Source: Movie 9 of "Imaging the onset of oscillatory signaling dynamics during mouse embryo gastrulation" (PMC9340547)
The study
The authors culture mouse embryos on a light-sheet microscope from gastrulation to early somite stages, film a reporter of the segmentation clock gene Lfng, and disturb Notch signalling or clock genes by drug or mutation to test their role in early reporter dynamics.

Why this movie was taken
It is the genetic test of Notch signalling. The embryo lacks Rbpj (label "RBP-J KO"), the core transcriptional activator of Notch signalling; control, DAPT-treated and Hes7 mutant embryos are in other movies. The only signal is LuVeLu, a Venus reporter driven by an Lfng regulatory sequence, shown in blue-cyan (brighter to white means more signal). One embryo is shown as maximum intensity projections in two views: posterior (top) and distal (bottom). Stacks were registered and rotated in processing, so slanted dark edges are probably image borders. The clock is hr:min, with 00:00 at early allantois bud stage, and runs to 26:12; frames are about 12 min apart (inferred from clock and frame count). Scale bar 200 µm.

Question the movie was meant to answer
How does LuVeLu signal change in space and time in an embryo without Rbpj?

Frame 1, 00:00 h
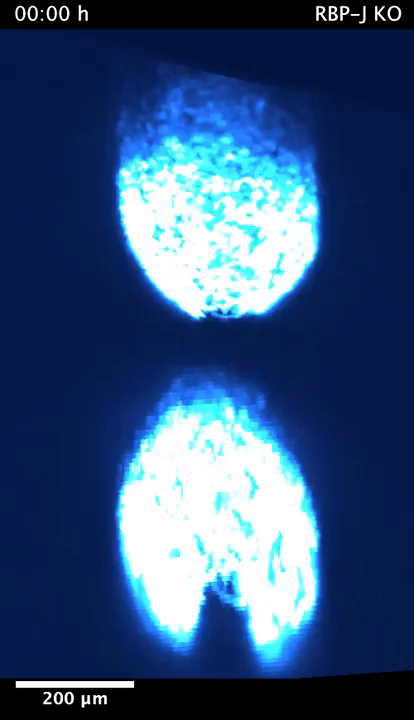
The embryo is gastrulating: epiblast cells enter the primitive streak at the posterior, become mesoderm, and spread around both sides toward the anterior. Part of this mesoderm will become presomitic tissue. In older embryos, Lfng transcription there pulses about every two hours as part of the segmentation clock. Notch cleavage releases an intracellular domain that works with RBPJ to activate Lfng and Hes7, while Hes7 and Lfng feed back negatively. LuVeLu reports activity of the Lfng regulatory sequence through a short-lived Venus, so its signal can rise and fall. Removing Rbpj asks whether early reporter activity, and any pulsing, needs canonical Notch transcription.

The mesoderm is caught at the peak of a strong early reporter pulse, which the study uses as time zero. The reporter is as close to display saturation here as in a control embryo at the same stage, so this activity does not strictly require RBPJ. Signal fills the streak region and two lateral wings, probably nascent mesoderm, and fades proximally toward the allantois and extraembryonic tissue. The wings flank a reporter-poor anterior midline, whose dark apex near the distal tip probably marks the node region. Other inputs, perhaps Wnt or FGF, could drive this expression; loss of RBPJ's repressor role could also contribute. Much of the signal is saturated, so modest pulses could be hidden, and one frame cannot reveal oscillation.

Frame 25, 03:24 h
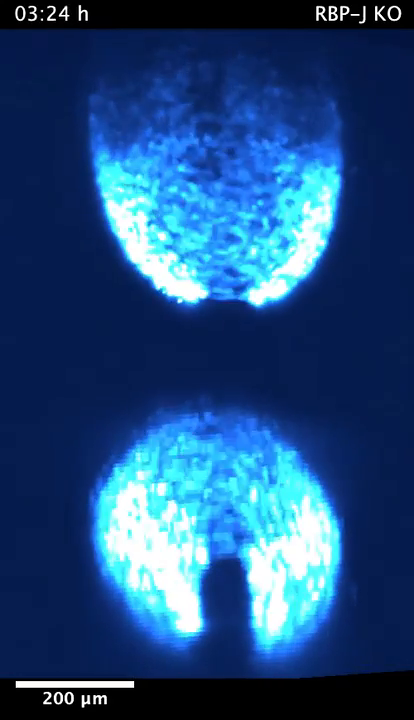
The mesoderm comes down from its early reporter pulse, and the streak region switches off first before the decline spreads outward into the wings. Over the first half hour Venus stays near saturation everywhere. From about 01:12 the posterior midline dims, and by 03:24 the streak and adjacent mesoderm are clearly weaker, while the wings beside the reporter-poor anterior midline stay brightest.

Because Venus is short-lived, this fall suggests that Lfng-driven transcription drops in a coordinated way among neighbouring cells even without RBPJ. A control embryo loses signal in the same midline-first order, so the decline is probably normal and RBPJ-independent. A Hes7 mutant also dims after its peak, so Hes7 feedback is unlikely to be the only brake. Some of the pattern may instead come from strongly expressing mesoderm leaving the streak as weaker cells replace it. Uniform bleaching would not produce this order. The streak-side mesoderm stops falling at about 02:48 and holds level to 03:24, which is too brief to call a new pulse.

The embryo also widens by roughly a quarter, consistent with growth and mesoderm spreading. The few bright cells in the midline apex disappear, sharpening the probable node border.

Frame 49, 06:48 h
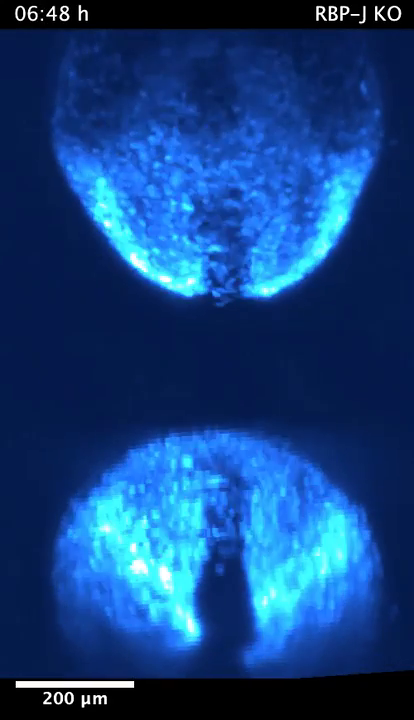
The mutant mesoderm keeps descending from its early pulse, but the descent is stepped, not smooth. Posterior mesoderm loses Venus from about 03:36 to 05:00, holds and rises by a few percent to about 06:00, then falls again to 06:48, with both sides of the midline in near step. The ripple is small, but its spacing of about two hours is what a weak clock cycle would give, and a control embryo shows a similar ripple at about 05:36. One or two small ripples are suggestive at most. If they are cycles, neighbouring cells are pulsing together without RBPJ while the larger early pulse runs down.

Expression also becomes spatially restricted. Cells on both the streak side and the outer anterolateral side dim, leaving an oblique band in each wing, from the lateral flank toward the anterior midline. These cells may sit where presomitic mesoderm is maturing and keep an RBPJ-independent input longest; bleaching could lower the overall level but would not by itself create this band or the ripple.

The reporter-poor midline lengthens posteriorly into the former streak zone, with a few weak cells inside, probably as node-derived axial tissue extends or midline cells switch off. The embryo widens by more than a quarter as it grows and its distal end broadens.

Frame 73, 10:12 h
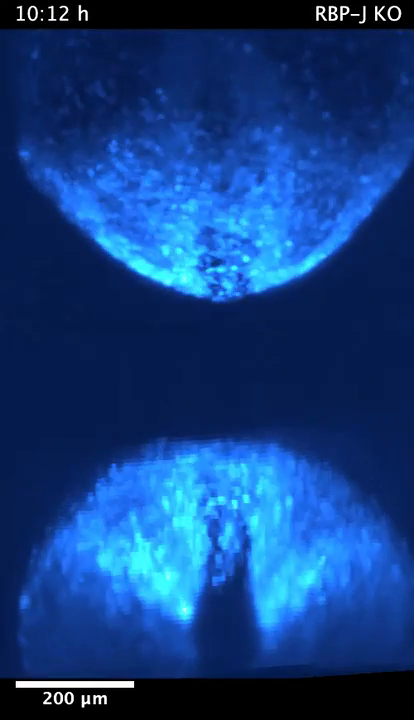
The mutant mesoderm pulses: Venus in the posterior tissue beside the streak reaches a low at about 07:12, rises to a peak near 08:24, dips at about 09:12 and peaks again near 10:12. Each rise is only about a tenth or less of the local signal, but left and right move together. With the ripple near 06:00, the peaks are about 2.1 h apart, close to the 2.2 h spacing of a control embryo. Tissue nearer the anterior peaks up to about half an hour later, which fits a shallow wave starting posteriorly. Lfng-driven transcription can therefore cycle, and cells can stay in step, without RBPJ. The oscillation could rest on Hes7 feedback with Wnt or FGF input, or on residual Notch activity that does not use RBPJ; the reporter cannot separate these.

Meanwhile the lateral flanks keep dimming steadily while mesoderm beside the midline stays on, turning the oblique bands into a medial domain that fades laterally and anteriorly. This is probably forming presomitic mesoderm, while lateral and more anterior cells leave that state. Cell movement toward the midline could contribute to the redistribution, but would not readily give repeated rises on both sides.

The midline stays solidly reporter-poor anteriorly, but its posterior part becomes a mosaic with more bright cells, perhaps node-streak border cells mixing or overlapping in projection. The embryo widens by at least a sixth, reaching the image edge.

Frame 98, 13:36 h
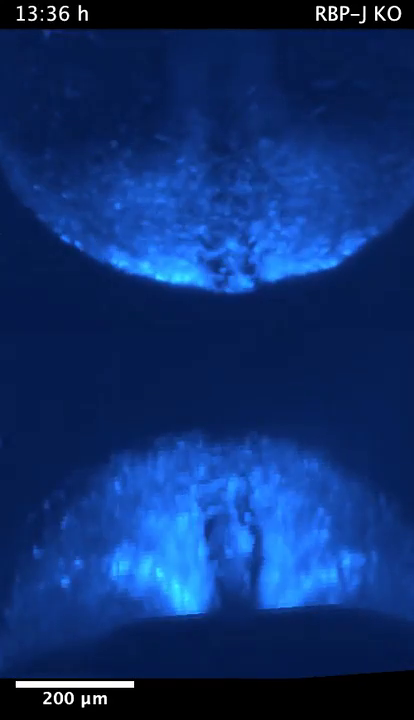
The mutant mesoderm loses Venus again, and its rhythm now rides as shoulders on a falling baseline. After the peak near 10:12, posterior tissue falls to about 11:24, nearly holds its level until about 12:24, and then drops faster to 13:36. The hold comes about two hours after the previous peak and appears on both sides, so it is probably one more weak cycle without RBPJ. It produces no rise in the raw signal, either because the baseline falls quickly or because cells are beginning to lose step. Bleaching may add to the decline but would not create the hold.

The anterolateral part of each paraxial domain now keeps the most reporter, probably because anterior presomitic cells retain an RBPJ-independent input longer than newer posterior cells. One lateral cluster there flares around 11:00 to 11:48, then dims but stays brighter than its surroundings. Nearer the midline the imaged volume cuts off the anterior edge of both domains, so the true rim cannot be judged. No segmental boundary or sharp stripe is visible, whereas a control embryo at this age already has brighter, more sharply confined anterior signal.

In the midline, scattered positive cells give way to a compact patch, clearest around 12:24 to 13:00 and weaker by 13:36, with narrow reporter-poor strips separating it from paraxial mesoderm. They may be node-associated or axial progenitors gathering, or overlying epiblast seen in projection. The broader, flatter distal contour fits continued growth.

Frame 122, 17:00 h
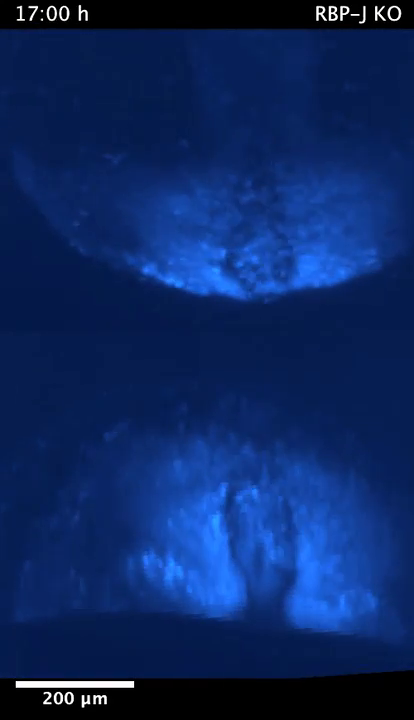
The mutant mesoderm keeps lowering its Lfng-driven transcription, with only faint traces of the two-hour rhythm left. Posterior tissue stops falling at about 13:48 to 14:24, even rising by a few percent, and slows its fall again around 16:00 to 16:36; these fall at roughly the expected spacing of the earlier peaks. The ripples are now too small to see without following the signal over time, so the cells may be losing step or each may be pulsing more weakly. In zebrafish, cells without Notch coupling drift out of synchrony over about 5 to 8 cycles (PMC4654481), and a similar drift could be at work here.

Venus falls most on the streak side and flanks, leaving paraxial mesoderm beside the midline as the main expressing tissue. RBPJ-independent drive therefore persists, but weakly; bleaching or blur could exaggerate the decline.

The anterolateral cluster on one side outlasts its surroundings. It dims slowly and stands apart from the medial domain across a weaker gap. These may be anterior presomitic cells shutting off late, but a boundary here is not proof of a somite.

The midline patch loses its bright cells by about 15:48. What remains is a wider, weakly positive oval, tapering anteriorly, with sharper reporter-poor borders. This fits a node and axial plate sorting out from paraxial mesoderm better than continuing mixing of bright cells, though without a node marker that identity is provisional.

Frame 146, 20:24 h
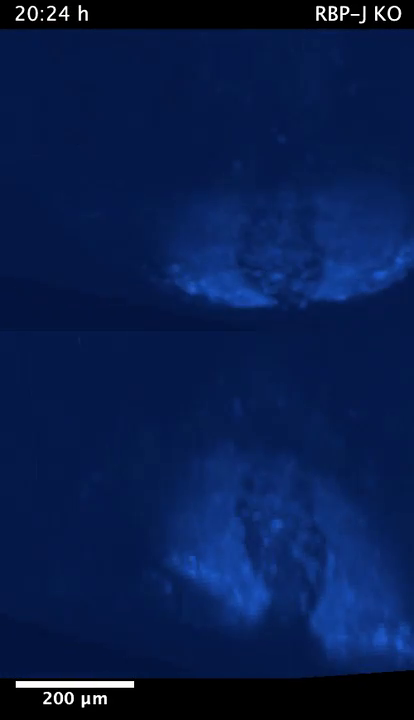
The mutant mesoderm continues its slow decline to about 20:00, and its remaining Lfng-driven transcription gathers into a narrower paraxial domain. The abrupt loss that follows, between 20:00 and 20:12, is probably not biological: paraxial tissue loses roughly a fifth to a quarter of its signal in one 12-minute step, haze around the embryo drops with it, and a control embryo dims in the same sudden way at the same point of its own recording. No pulse is clear before the step, so either the rhythm has become too weak or the cells have lost step.

The anterior rim resists longest. On one side, the persistent cluster now joins the medial tissue as an oblique row of brighter cells, with almost no reporter anterior to it. The separation seen at 17:00 was therefore probably not a segment boundary. This row may mark where presomitic cells leave the expressing state, using a front that does not need RBPJ. A matching row persists on the other side, but the image edge cuts it off.

The midline oval widens by about a fifth, from roughly 90 to 110 µm, most of it before the step. Its weak inner streak fades, leaving a few isolated positive cells that the reduced haze helps to show. The probable node and axial plate seem to be enlarging, although tilt could exaggerate their width.

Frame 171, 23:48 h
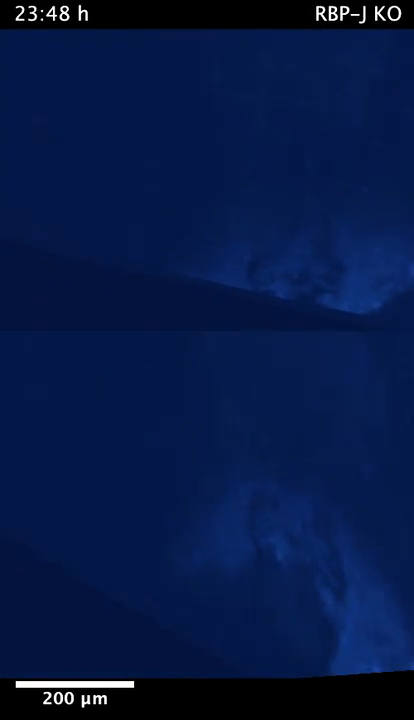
The mutant paraxial mesoderm still expresses the reporter weakly, but the abrupt one-sided loss here is probably not a biological switch-off. Until about 21:24 the oblique anterior row stays at least as bright as at 20:24, so those cells maintain RBPJ-independent expression for at least another hour. The row then fades from 21:36 and is gone by 22:12, as the slanted stack border cuts into this distal tissue in the posterior view. The embryo has probably grown or drifted out of the imaged volume, so this side can no longer be judged.

The opposite paraxial domain remains partly in view and dims more slowly, keeping a diffuse signal toward its anterior end. Low residual transcription is the simplest reading, although blur, bleaching and declining health could contribute. The signal is now too weak and too much of the tissue is lost to tell whether any cycling remains.

The midline keeps a few weak cells posteriorly and a narrow strand beside the surviving paraxial domain. Its emptier anterior part may also reflect clipping, so I would not infer further node enlargement.

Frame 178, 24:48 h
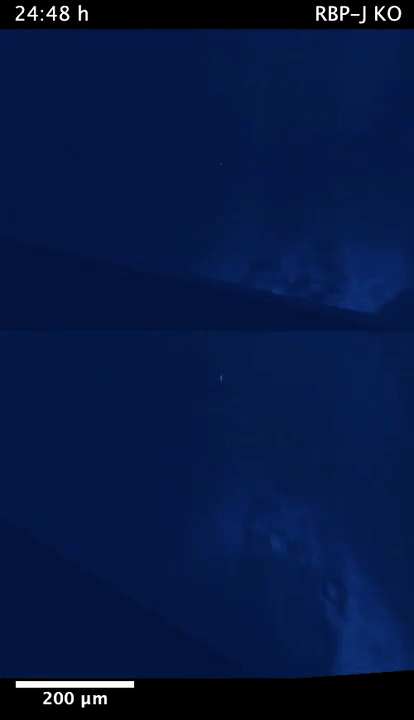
The mutant mesoderm loses a little more reporter on both sides. On the clipped side, the diffuse tissue still in view beside the midline fades almost to background by 24:48. The opposite paraxial domain loses about a quarter of its signal and remains the main expressing tissue, strongest toward its anterior end. One hour is only about half an expected clock cycle, and so little tissue remains in view, that this interval cannot exclude a pulse. Weak RBPJ-independent transcription probably persists in presomitic cells, although drift out of best view or declining health could explain much of the fall.

A small group of midline cells stays positive and hardly dims while its surroundings fade, which makes uniform bleaching a poor explanation for the paraxial loss. The narrow strand beside the surviving paraxial domain shortens and partly encloses a reporter-poor pocket, perhaps a few cells rearranging at the axial–paraxial border. This is local remodelling at most; no somite boundary is evident.

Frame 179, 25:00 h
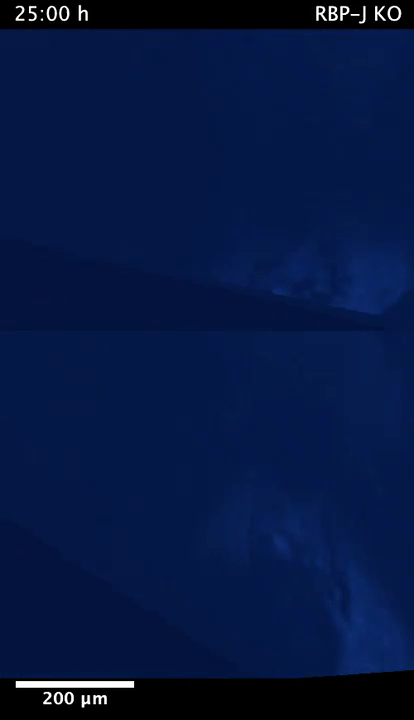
The mutant mesoderm holds its weak Lfng-driven transcription almost unchanged over these 12 minutes. Venus in the surviving paraxial domain stays low, diffuse and strongest anteriorly, with no rise or moving front. This is about a tenth of an expected clock cycle, so it neither supports nor excludes a pulse. It does suggest that the remaining RBPJ-independent activity is fading slowly rather than shutting off abruptly.

The small positive midline group also persists in place, so these are probably the same cells still expressing or retaining reporter.

The only local change is at the axial–paraxial border: the rounded reporter-poor pocket becomes a narrower, longer slit, and the weak cell that seemed to lie inside it now lines up with the strand on its midline side. The cells may be shifting along the border as the axial tissue elongates, but a slight tilt could produce the same change in projection, so it is not evidence of a somite boundary forming.

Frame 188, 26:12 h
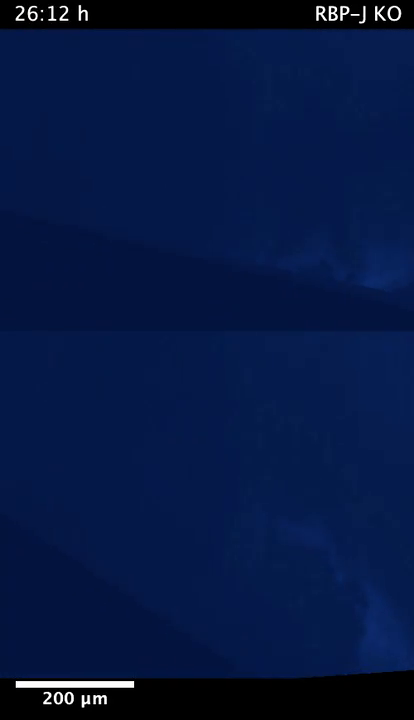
The mutant paraxial mesoderm still expresses the reporter weakly at the end. Venus in the surviving domain dims by about a third and stays strongest anteriorly. The midline group loses its distinct bright cells by about 25:36 to 25:48, leaving a faint band continuous with the paraxial signal, while the diffuse tissue on the clipped side nearly disappears. Part of this loss is probably the embryo leaving the imaged volume, because the stack border cuts further into the distal tissue and the paraxial domain shifts toward the image edge. The border slit also vanishes by about 25:48, so a changing view explains it better than axial elongation.

Over the whole movie, RBPJ is not needed for early reporter activity or its later restriction to paraxial mesoderm. Nor is it needed for the first pulses: posterior mesoderm ripples about every 2.1 h from roughly 04:00 to 17:00, in step on both sides, at close to the control period. What is missing is the later strong expression and sharp anterior stripes of the control, and no somite boundary appears. Canonical Notch therefore looks more important for amplitude, stripe formation and perhaps lasting synchrony than for starting the rhythm. Fixed Rbpj mutants at E8.5–9.0 lose Lfng in presomitic mesoderm but keep variable Hes7 patterns and weak cleaved Notch (PMC2739441), so some Notch activity may remain. Early saturation, late signal loss and a single embryo limit the conclusion.

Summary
In gastrulation, epiblast cells enter the primitive streak and become mesoderm, part of which forms presomitic tissue. Notch normally acts there through RBPJ to help drive Lfng, which LuVeLu reports through short-lived Venus. In this Rbpj mutant, streak mesoderm and both wings are at the peak of a strong early pulse, near saturation, at 00:00. Venus falls along the posterior midline first by 03:24, then leaves an oblique band in each wing by 06:48. On this falling baseline, posterior mesoderm pulses weakly about every 2.1 h, in step on both sides, with the clearest peaks near 08:24 and 10:12 and only faint ripples by 17:00. By then the signal lies mainly in paraxial mesoderm, flanking a reporter-poor midline oval, probably node and axial plate. A sudden dimming at 20:00 to 20:12 is probably an imaging change. Bright anterior cells persist until about 21:24 on one side. From then the stack border cuts into this tissue, so the weak, patchy signal at 24:48 and 26:12 mixes biology with lost view. The embryo nearly doubles in width by about 10:12, when it reaches the image edge. No somite boundary is seen.

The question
The movie answers this well for the early hours. It shows that zygotic RBPJ is not required for early reporter activity (00:00) or for its restriction to paraxial mesoderm (10:12, 17:00). It also shows repeated, left-right synchronous ripples of about a tenth of the signal or less, with peaks near 04:00, 06:00, 08:24, 10:24, 12:24, 14:24 and 17:00 once the falling baseline is removed. The last are weak, and none before about 03:00 can be judged because of saturation. A control embryo ripples every 2.2 h and a DAPT-treated one about every 2.3 h, so the early rhythm does not depend on full Notch signalling. The mutant lacks the control's later strong anterior stripes. Residual Notch activity is possible, because other Rbpj mutants keep weak cleaved Notch and varied Hes7 patterns (PMC2739441). One mutant embryo cannot give a reliable period difference, and after about 20:00 the frames say little about cycling.

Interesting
First, the mutant pulses at first and then fades into ripples (07:12 to 17:00). Cells could be drifting out of step, as zebrafish cells do over about 5 to 8 cycles without Notch coupling (PMC4654481), or each cell could be pulsing more weakly. I am fairly sure of the rhythm to about 12:24, less sure after; single-cell traces would separate these.

Second, the reporter switches off in order, streak midline first and anterior paraxial cells last (03:24 to 20:00), and the ripples reach tissue nearer the anterior up to about half an hour later. A posterior Wnt/FGF gradient or a clock slowing anteriorly could set both without RBPJ. I am fairly sure of the order, not the cause; tracking cells with a constitutive nuclear marker and inhibiting Wnt or FGF would test it.

Third, a mosaic midline becomes an oval with sharp reporter-poor borders (10:12 to 17:00), suggesting that axial and paraxial cells sort without RBPJ. I am moderately sure of the shape, but its identity is a guess; Brachyury, Foxa2 and Tbx6 staining, compared with controls, would test it.

